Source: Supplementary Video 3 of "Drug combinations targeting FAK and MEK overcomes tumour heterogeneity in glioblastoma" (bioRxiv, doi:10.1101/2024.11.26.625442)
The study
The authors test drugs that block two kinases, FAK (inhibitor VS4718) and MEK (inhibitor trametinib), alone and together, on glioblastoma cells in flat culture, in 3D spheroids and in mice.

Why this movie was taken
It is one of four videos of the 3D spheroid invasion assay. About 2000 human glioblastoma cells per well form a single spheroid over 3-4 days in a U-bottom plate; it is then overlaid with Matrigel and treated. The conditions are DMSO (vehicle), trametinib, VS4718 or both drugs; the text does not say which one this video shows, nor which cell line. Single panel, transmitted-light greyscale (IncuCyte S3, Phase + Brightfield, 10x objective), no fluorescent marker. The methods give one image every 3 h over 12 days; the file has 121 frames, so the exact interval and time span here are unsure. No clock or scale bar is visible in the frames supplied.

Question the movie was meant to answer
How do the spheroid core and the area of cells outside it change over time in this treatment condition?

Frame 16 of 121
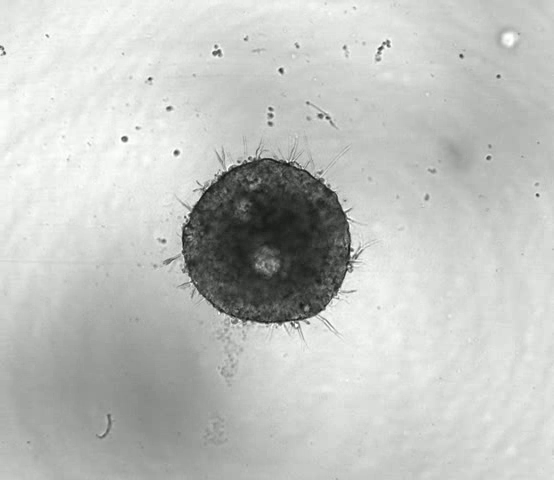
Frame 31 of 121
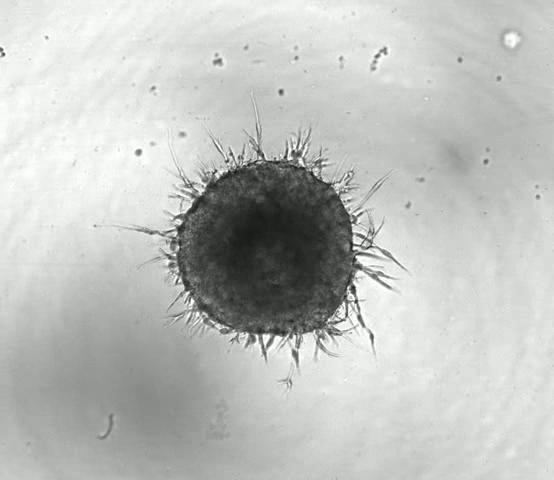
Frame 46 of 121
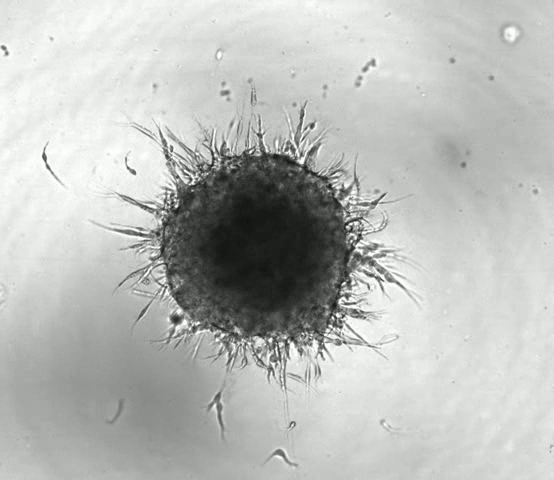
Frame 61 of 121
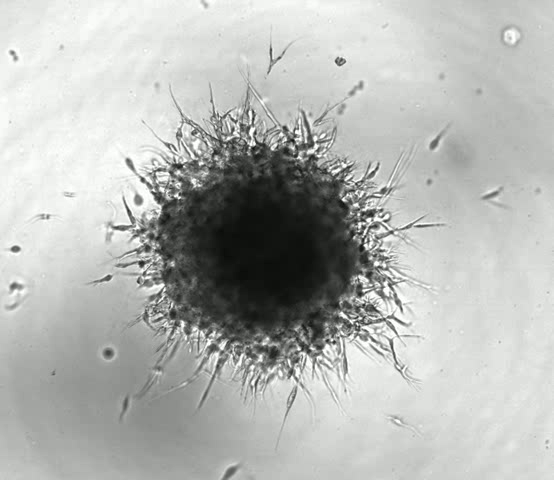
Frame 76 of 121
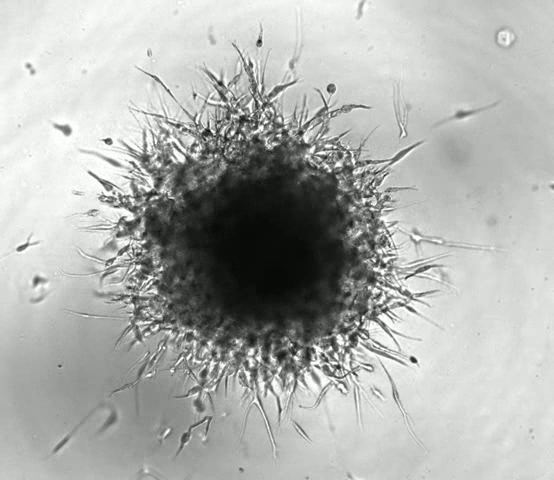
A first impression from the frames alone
Matrix moves inward while cells move outward. Seen: shed cells and debris on several sides converge on the spheroid. Near pieces move first and distant ones follow, while the fringe lengthens outward. A curved fibre at the lower left and a pale two-lobed body that enters from the left both drift inward. The pale body seems to move faster as it nears the fringe. Inference: invading cells contract the gel, so outside area and cell displacement understate how far cells crawl through the matrix. The assay would then mix migration with matrix strain, and a drug acting on FAK could change either one.

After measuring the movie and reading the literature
Gel is pulled inward as tumour cells spread
In a spheroid of brain-tumour cells given a MEK inhibitor, 35 of 40 tracked bits of debris in the surrounding gel moved in toward the spheroid while its cells crawled outward, as expected if the cells pull on the gel, though the cause was not tested.

The cause is not tested here: there are no gel-bound beads, no myosin inhibitor and no killed spheroid, and each condition is a single well. What can be tested is the motion, and it is real. Video 3 is the trametinib well. After removal of stage jumps of up to 20 px, 35 of 40 surviving debris spots moved toward the spheroid between frames 10 and 40 while the fringe lengthened. Spots starting 150-200 px from the core centre moved in by a median 27.5 px, those at 200-250 px by 10.4 and those beyond by 2, with about 1 px sideways. Onset travels outward (58 of 70 spots, Spearman 0.92). Without any stage correction, the lower-left fibre and an upper-right debris chain come 102 px closer by frame 60. The lower right has one usable spot. Six nearby spots hardly moved, later averages are noisy, and after frame 60 too few spots survive to follow the gel. The pale body speeds up, but it is a single body and may be alive.

The other wells serve as comparisons. The combination well repeats the pattern (52 of 58 inward). DMSO is weaker and patchy (33 of 40), and its decay with distance is not clear at later frames. With VS4718 alone 15 of 61 spots moved inward and most drifted slightly out; 16 of 70 were pulled in at some time, mostly near and late. That contrast argues against debris simply sliding down the curved well floor. The order of the pull matches the order of fringe width, so the simplest account is that invading cells haul in the Matrigel. With four wells this is inference.

The reader's wider claim, that outside area understates crawling, is reasonable but unmeasured. Shifts of roughly 30-85 um by frame 40 (scale inferred) are not negligible beside the fringe. A specific drug effect is not shown: trametinib and DMSO intervals overlap. Gel hauling as the reason for the late fall in invaded area fits poorly, because the combination radius rises slightly while the gel moves in and falls as that motion slows.

The paper plots invaded area outside the core and describes regression; nothing read mentions gel movement. The phenomenon is known: the nearest opened paper tracked landmarks toward breast cancer spheroids in a basement-membrane assay, and glioblastoma spheroids contract collagen. What is left is a new case, in Matrigel, with a four-well drug comparison that needs replicates and beads.

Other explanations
1. Debris sliding down the curved well floor (8% as main cause): should act in every well; V2 spots mostly do not converge (15 of 61) and V3 onset is delayed with distance. Not excluded as a helper, for instance if the gel loosens from the floor in some wells.
2. Stage shift, flow or zoom (about 1% in V3): two fibre-to-debris separations shrink by over 100 px. Zoom would make shift rise with distance; V3 and V4 fit the reverse at frames 30-40. Less secure in DMSO. The slight outward drift in V2 does rise with distance, so it may be partly optical or a reference error.
3. Live cells crawling inward (3%): the curved fibre and debris chain move as fixed shapes; the pale body could be alive.
4. Spheroid surface tension or fluid loss before invasion, as in PMC11069407 (5%): V3 motion is small before the fringe grows and the core enlarges; short hairs are already present by frame 16, so an early share is not excluded.
5. Tracker capture or uneven loss of spots (3%): the shuffle null and smudge reference argue against it before frame 40; it limits later values.

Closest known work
Nearest: PMC13768457 (opened, passages): MDA-MB-231 spheroids in a basement-membrane assay, same Corning 7007 plates; matrix landmarks move centripetally, >500 um away, mean 2.9 um/h over 29 spheroids, earlier where protrusions appear first. Same phenomenon, same kind of tracking. Left as new: glioblastoma in Matrigel, and a side-by-side of MEK, FAK and combined inhibition, one well each.
PMC7192581 (opened, passages): U87 and A172 glioblastoma spheroids contract collagen, marker tracking in brightfield; collagen and 12 h, no drug comparison seen.
PMC11069407 (opened, passages): glioblastoma spheroids contract collagen before migration, even while the spheroid expands.
PMC5303286 (opened, passages): MEK inhibitor PD0325901 gives glioblastoma stress fibres, pFAK at adhesions and reduced dispersal; gel pull not reported in passages read.
PMC6834294 (not opened, abstract only): Matrigel patterning reflects contractility.

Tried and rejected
First tracking pass lost nearly all spots at the frame 24 stage jump; redone with cross-correlation guidance. Elastic recoil in V3 after frame 60: not testable, too few surviving spots. A stronger pull with trametinib than DMSO: dropped, intervals overlap. Gel hauling as the cause of the late area fall: timing in V4 and V3 does not support it. Fixed 3 h interval: rejected, since the 264 h panel matches the end of the file. DMSO near-field medians after frame 50 rest on 2-5 spots and are negative; not interpreted.

